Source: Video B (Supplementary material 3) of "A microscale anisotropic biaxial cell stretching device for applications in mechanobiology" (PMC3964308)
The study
The authors build a transparent silicone (PDMS) microfluidic device in which human foreskin fibroblasts (HFF) sit on a fibronectin-coated, 10 µm thick suspended membrane. Low pressure in four chambers around the cell chamber pulls on its walls and the attached membrane, with the two orthogonal axes controlled independently.

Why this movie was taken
It is one of two videos of the device in operation. It is a single-panel view from the top, apparently phase contrast, with no fluorescent marker. The central cell chamber is 800 × 800 µm; two of the four low pressure chambers are visible, at left and right. The file has no descriptive caption; file order and the frames suggest that the vertical axis is actuated here. The pressure, strain, frame interval and any repetition of the stretch are not stated for this file. There is no printed clock or scale bar.

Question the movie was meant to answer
What happens to the chamber walls, the membrane and the attached cells when low pressure is applied along one axis?

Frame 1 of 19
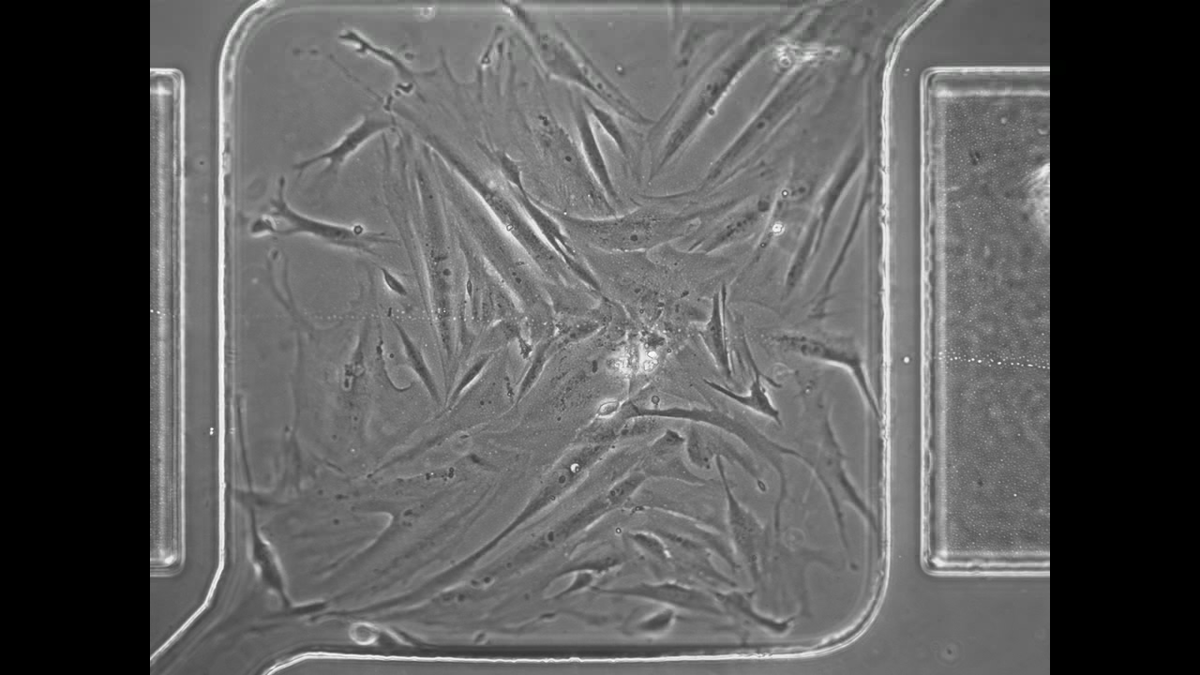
Human foreskin fibroblasts are spread over a fibronectin-coated silicone membrane thin enough for the chamber walls to stretch. Fibroblasts grip fibronectin through integrins, which gather into focal adhesions and connect to contractile actin-myosin bundles. The cells therefore already pull on the membrane, and any strain in it should pass through those adhesions into the cytoskeleton and nucleus. The experiment asks whether low pressure along one axis, apparently the vertical one here, moves the walls and stretches the membrane, and whether the attached cells deform with it or slip and detach.

The fibroblasts now look well attached. Most are long spindles with tapered ends, and a few near the left wall are branched, with several processes reaching onto bare membrane. Toward the middle they overlap in a dense patch around a bright clump, probably rounded or dying cells or debris. Long axes point in many directions, often diagonally, so no single alignment dominates, and one stretch would load differently oriented cells along or across their length. The side walls run straight, consistent with a resting chamber, although one frame cannot prove zero strain. Phase contrast shows cell outlines but not adhesions or tension, so those remain inferred from other work.

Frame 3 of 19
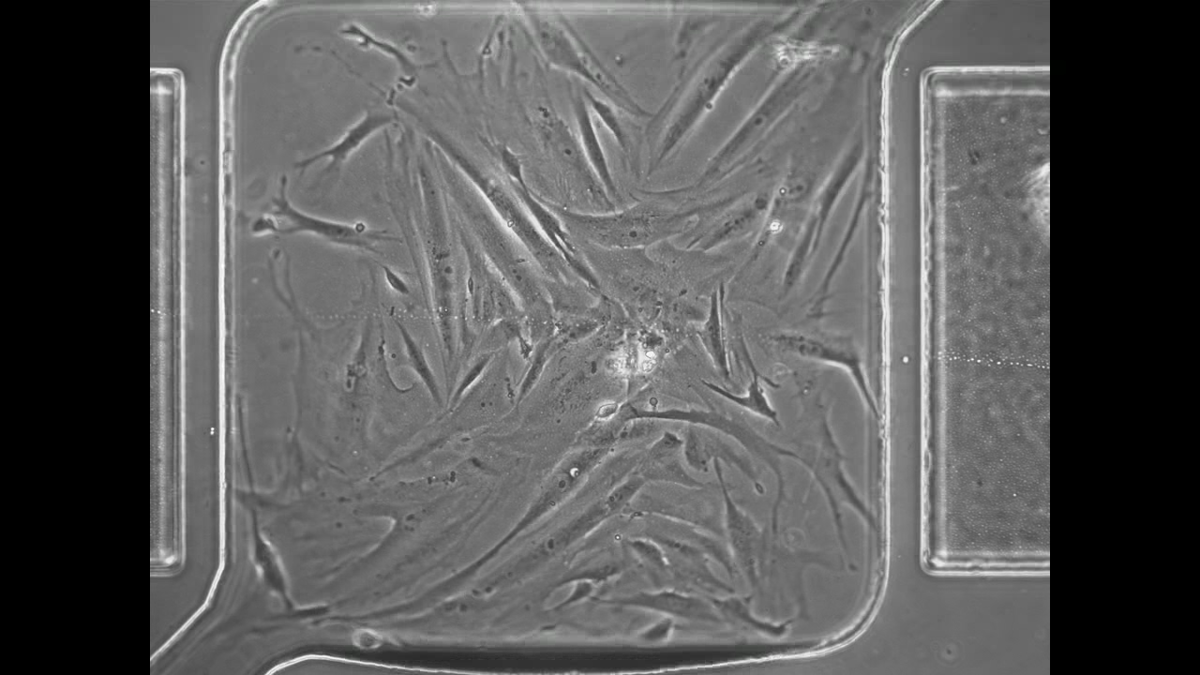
The vertical axis is now actuated: the lower chamber wall bows outward, most at mid-span, while the side walls barely move, and the membrane stretches with it. Fibroblasts above the central clump move up and those below it move down, while the clump hardly shifts. Cell landmarks far apart along this axis separate by very roughly 3%, and those across it draw slightly closer, as expected if a nearly incompressible sheet narrows while it lengthens.

The fibroblasts follow this graded displacement, keeping their neighbours and contacts, and no cell visibly rounds, retracts its tips or detaches. That favours adhesions holding and cells deforming passively with the membrane, since active migration would not sort movement by distance from the centre. Steep spindles are probably lengthened most, loading their actin bundles through integrins, but phase contrast cannot show that tension. The dark band by the bowed wall is probably refraction from tilted silicone, not cells pulling away.

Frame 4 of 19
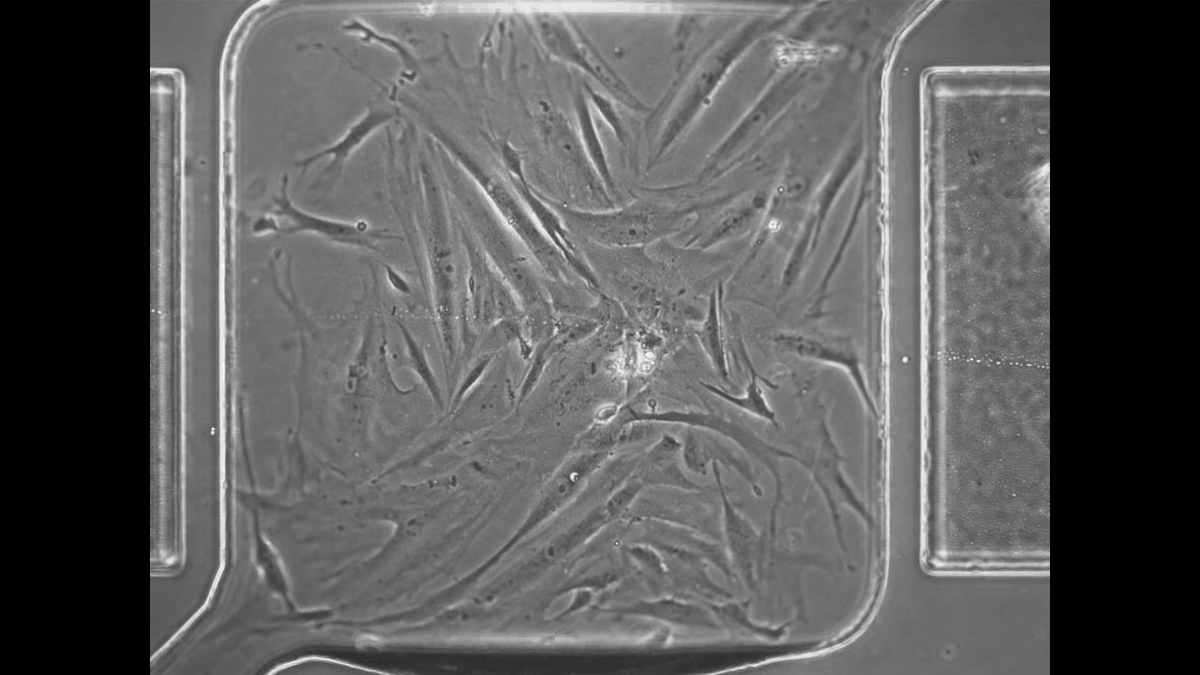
The membrane keeps lengthening along the vertical axis and the fibroblasts are carried further with it. The lower wall bows deeper, its mid-span now out of view. Granules in cells above the clump rise while those below descend by a similar amount, and the clump stays nearly still. Their separation grows by about another 2.5%, bringing the rough total to 5–6%. Landmarks across the chamber close by under 1%, probably because the side walls, which hardly move, restrain the narrowing.

The larger strain still produces no visible slip: tapered tips, branches and overlaps keep their places relative to neighbouring cells, and no cell rounds up. Adhesions therefore probably still hold, with the cytoskeleton stretching passively. Steeper spindles should be lengthened most and flatter ones little. Any slight turn toward the stretch axis would be passive; in other work, fibroblasts actively turn away from cyclic stretch, typically over hours.

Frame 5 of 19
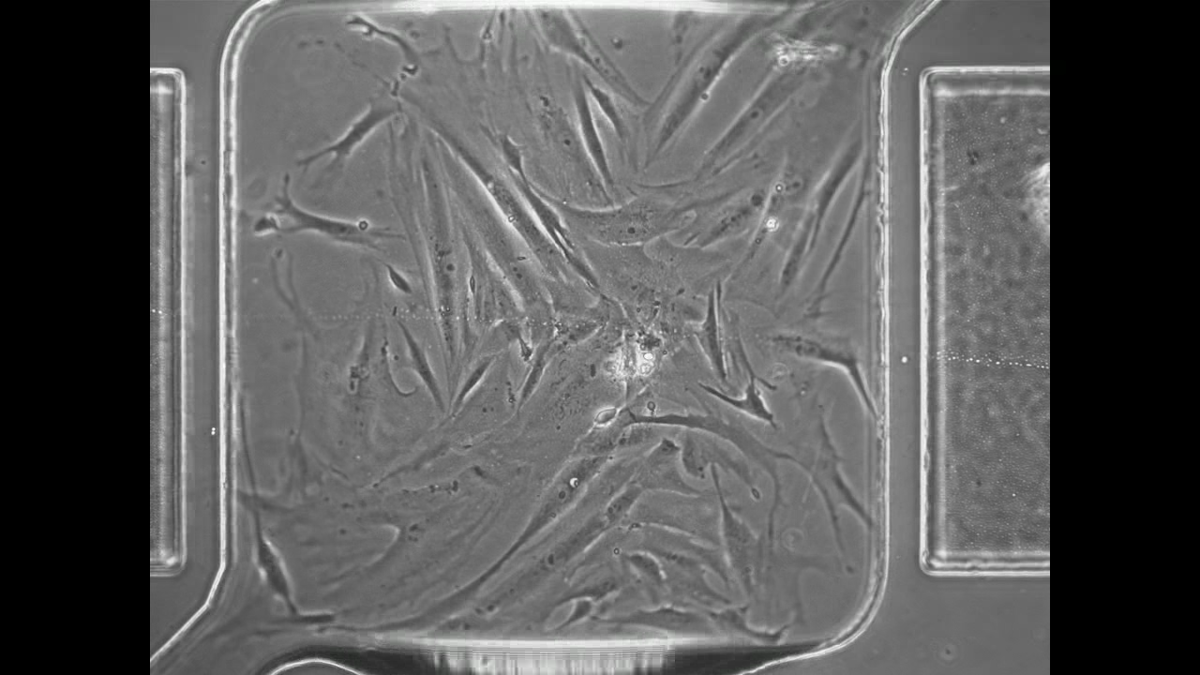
The membrane keeps lengthening along the vertical axis, and the attached fibroblasts take up another step of strain. Granules in cells near the upper wall rise while those in the lower cells descend, with displacement growing with distance from the almost stationary cells around the central clump. Their separation increases by roughly 2.5%, similar to the previous step, bringing the rough total to about 8%. Across the chamber, landmarks close by less than 1%, so stretch remains mostly along one axis.

The fibroblasts show no visible slip: the long diagonal spindle below the clump keeps its granules in order and its tapered end extended, and neighbouring overlaps persist. Integrin adhesions therefore probably still hold, with the actin network deforming passively, although small adhesion slippage or molecular turnover would be invisible here. The rounded cell at the foot of the chamber, already fading at the last step, is now lost beside the lower wall, where streaked light replaces part of the dark band. More steeply deformed silicone probably refracts light there and hides the cell, so its disappearance does not show detachment, but attachment at that edge cannot be judged.

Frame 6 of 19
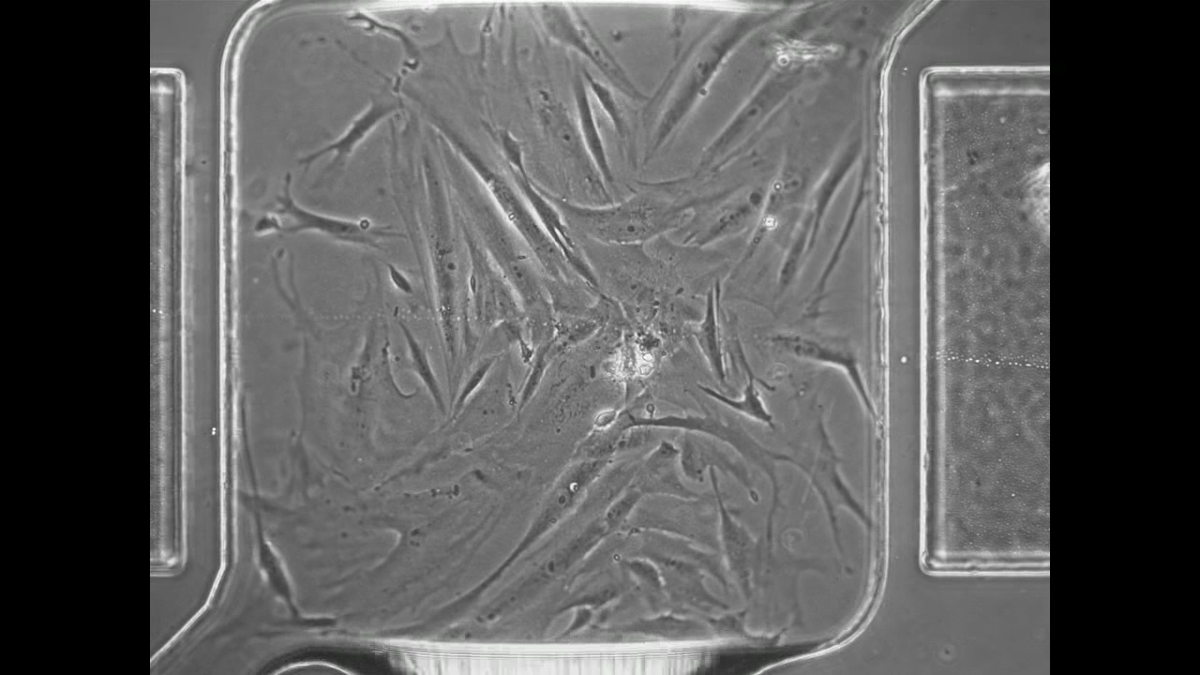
The membrane lengthens again along the vertical axis, by roughly 2%, a step slightly smaller than the last, bringing the rough total to about 10%. The fibroblasts follow in order: cells around the clump hardly move, the small oval cell just below shifts slightly, and granules nearer the lower wall descend most, while those near the upper wall rise. Landmarks across the chamber close by under 1% again.

Cell direction should now matter considerably. With narrowing of almost 4% so far, steep spindles should take most of the stretch and 45° ones a little over 3%, while cells lying about 30° from the horizontal should keep their length and flatter ones should be slightly compressed. In mammary epithelial cells, raising a held equibiaxial stretch from 13% to 30% enlarged focal adhesions, and vinculin tension rose as strain increased (PMC6023913); whether fibroblast adhesions respond at this strain is not shown here. Tips, overlaps and granule order persist without rounding or visible retraction, so passive deformation through holding adhesions still fits best.

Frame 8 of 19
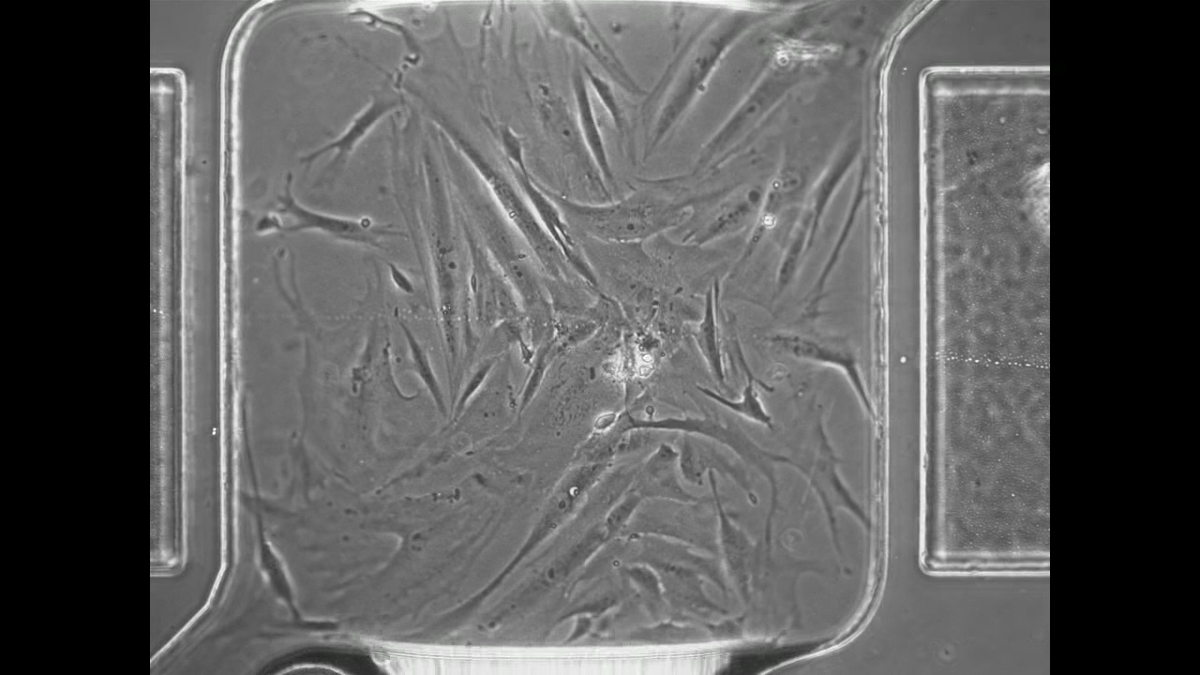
The membrane is still lengthening along the vertical axis, and the fibroblasts gain about 2%, bringing the rough total to about 12%. Frame 7 repeats frame 6, so the whole gain falls in one recorded step, only slightly smaller than the one before. The loading has therefore not clearly slowed, and nothing yet shows that pressure is near its set value. Chamber-wide landmarks close by a further 0.6–0.7%, so narrowing also continues in proportion. The cells are unlikely to resist this much, since silicone is typically far stiffer than fibroblasts.

The cells still follow the sheet in order. Near the clump they barely move, the small oval cell below it descends slightly, the granules of the long diagonal spindle descend more, and cells near the lower wall move most, while cells near the upper wall rise. Strain is therefore spread fairly evenly on both sides of the clump. Thin tips and overlaps persist without visible recoil or rounding, so passive stretching through holding adhesions remains the best reading.

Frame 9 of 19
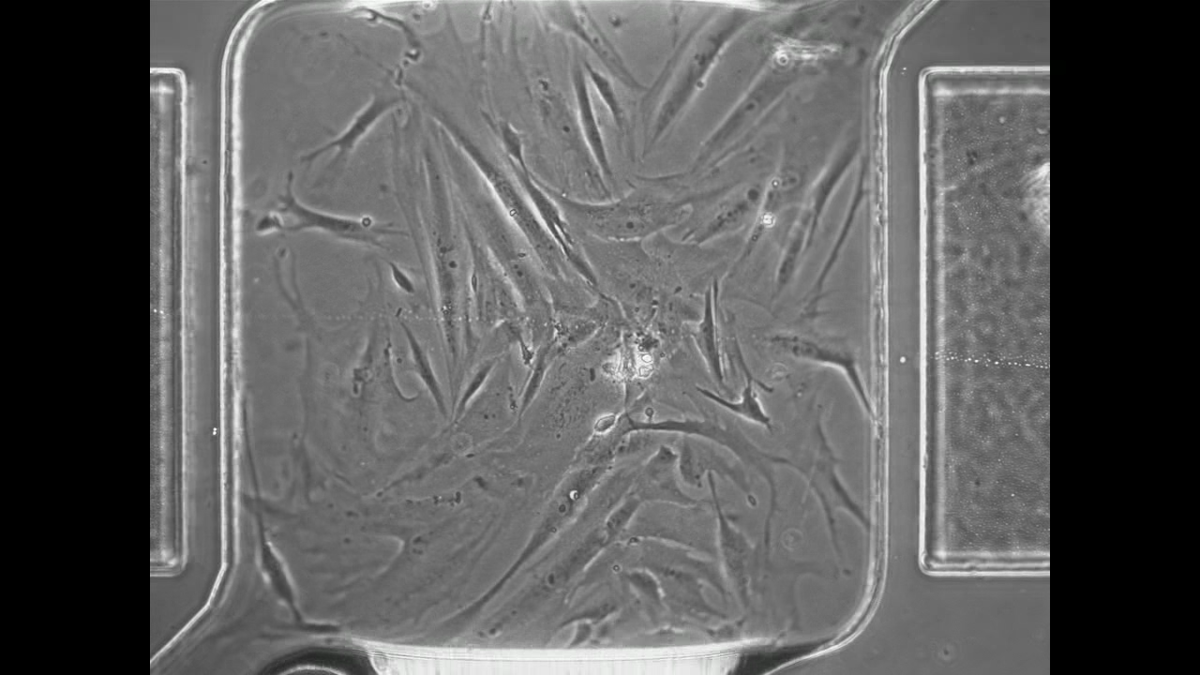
The stretch is slowing but has not stopped. The fibroblasts gain about 1.6% along the vertical axis, less than the previous 2%, bringing the rough total to about 14%, and landmarks across the chamber close by a further 0.5%. Granules in the lower cells and the oval cell below the clump descend, and cells on the upper side rise by a comparable amount for their distance from the centre, so both halves of the sheet still share the load. Pressure may be nearing its set value, but smaller pressure increments or a stiffening wall would look the same.

The branched cells near the left wall and their neighbouring spindles keep their tips, processes and spacing, so adhesions probably hold at this strain. A tiny rod beside them tilts by about 25° while the adjacent cells do not, so it is probably loose material rather than a cell end letting go. If the stretch is held, the actin network could begin relaxing its passive tension by crosslink turnover, typically over seconds to minutes, but phase contrast would not show that.

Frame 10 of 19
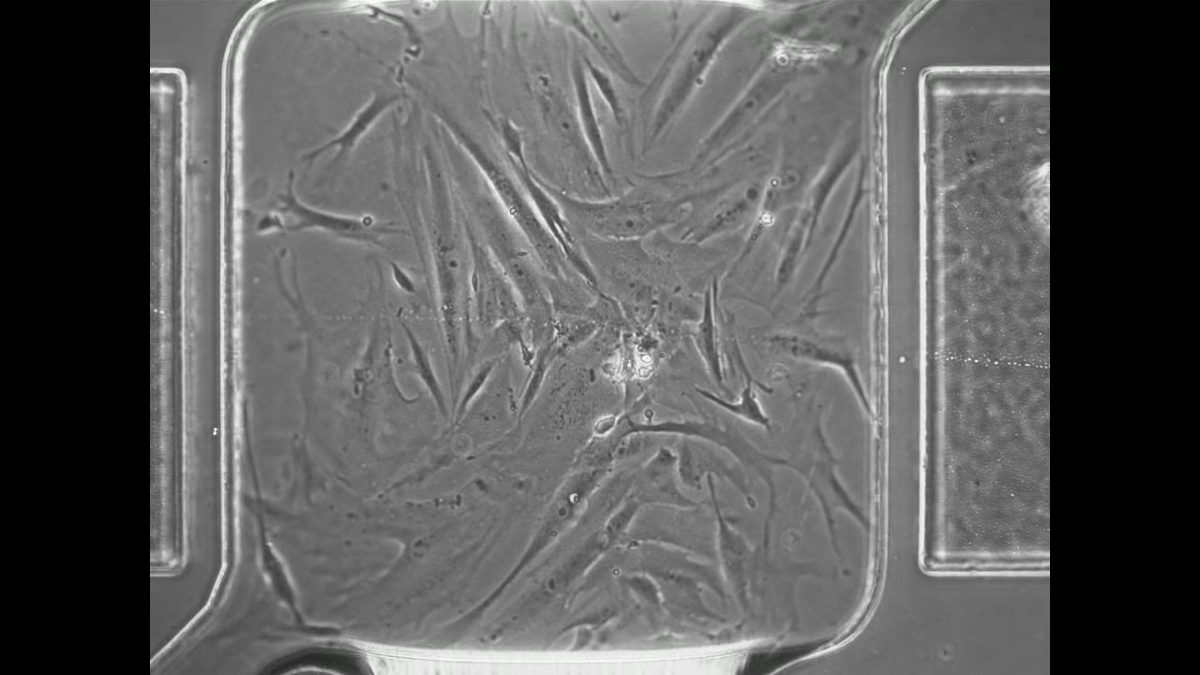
The membrane is stretched a little further, and the fibroblasts gain roughly 1.4% along the vertical axis, bringing the rough total to about 15–16%. Cells below the clump descend and those above rise, each by more the farther they lie from the centre, while those near its level barely move. Landmarks across the chamber close by another 0.4%, making about 5% in all. This step is slightly smaller than the last, so loading continues to slow without having stopped, which would fit pressure approaching its set value.

The branched cells near the left wall keep their processes, and the spindles beside them keep their tips and spacing, so there is still no visible slip. At this strain, geometry alone should turn a 45° spindle between 5 and 6° toward the stretch axis, so such a tilt would not show active reorientation. In other work, stretch opens Piezo1 and similar channels within milliseconds to seconds, so calcium signalling could already have begun, but it would be invisible here.

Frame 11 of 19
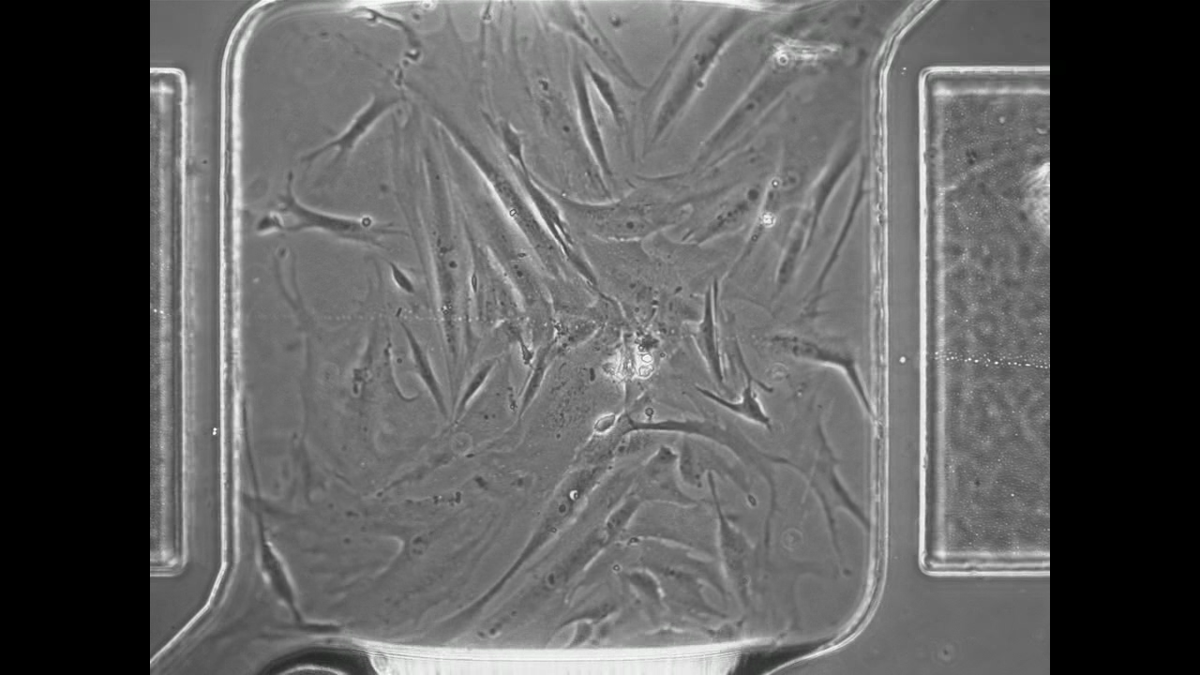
The membrane now appears to shorten along the vertical axis, carrying the fibroblasts back toward the centre. Granules in the lower cells rise, most near the lower wall, the oval cell below the clump rises slightly, and cells above settle down. About 1.4% of strain is lost, leaving a rough total near 14%, and landmarks across the chamber spread by about 0.4%, reversing the last narrowing. The largest stretch so far was therefore at frame 10. The suction is probably being eased, although a pressure fluctuation would look the same over one step.

The fibroblasts return to their frame 9 positions with no measurable offset, and even the loose rod returns to about its earlier place and tilt. Such an exact match fits elastic recoil through intact adhesions, but a repeat of the earlier image would look the same, so it does not by itself prove release without slip. If this is real release, steep actin bundles should be losing passive load. In other work, rapid shortening can buckle stress fibres before myosin restores their tension; neither can be seen here.

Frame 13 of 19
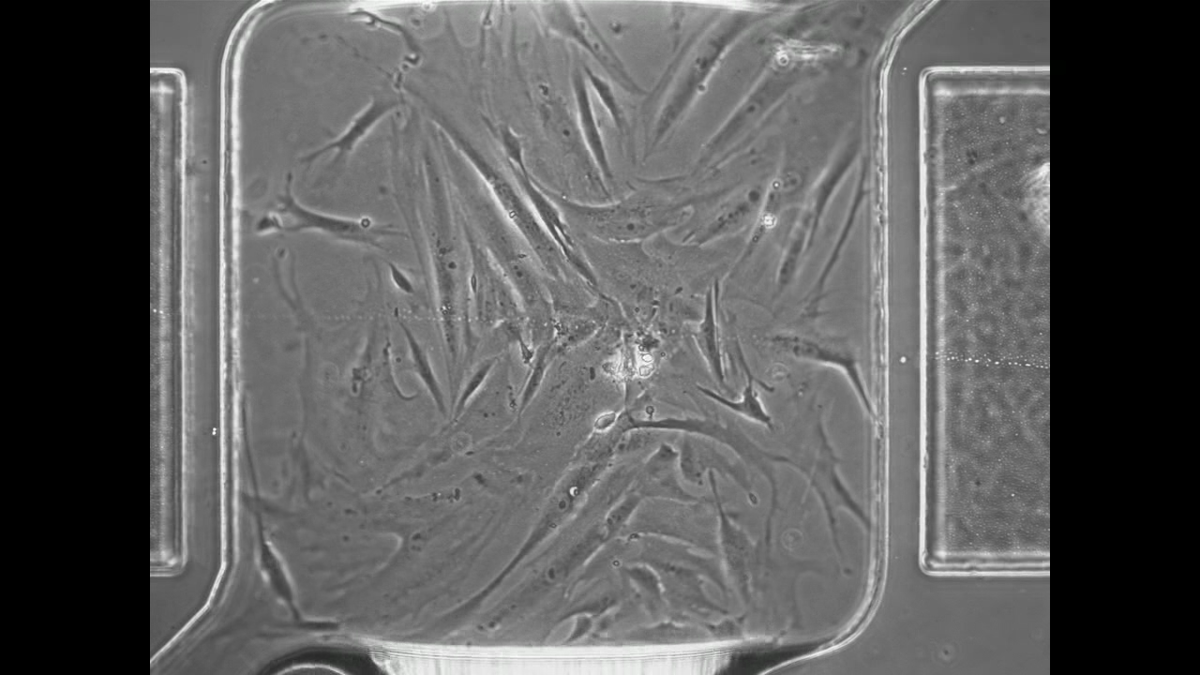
The membrane keeps shortening along the vertical axis, so the reversal seen at frame 11 continues and is more than a single-step fluctuation. The lower wall has eased back slightly. Granules in cells near it rise, the oval cell below the clump rises less, and cells above settle. About 1.5% of strain is lost, leaving about 12%, and the sheet widens by about 0.5%. Frame 12 repeats frame 11, so this loss is one recorded step, closely matching the loading step between frames 8 and 9; recoil is not slower than loading over this range.

The fibroblasts shorten in order with the sheet, and no spindle visibly kinks or trails its neighbours. In other work, stress fibres are already contracted against their adhesions and can shorten somewhat before going slack, so steep spindles would probably lose tension without buckling yet. The cells again coincide with their earlier positions, now those of frame 8, and the tiny rod has swung back almost upright as it stood then. Loose material would not be expected to retrace a tilt so faithfully, which raises the possibility that loading images are being shown in reverse. Recovery of the cells is therefore only weak evidence about adhesion.

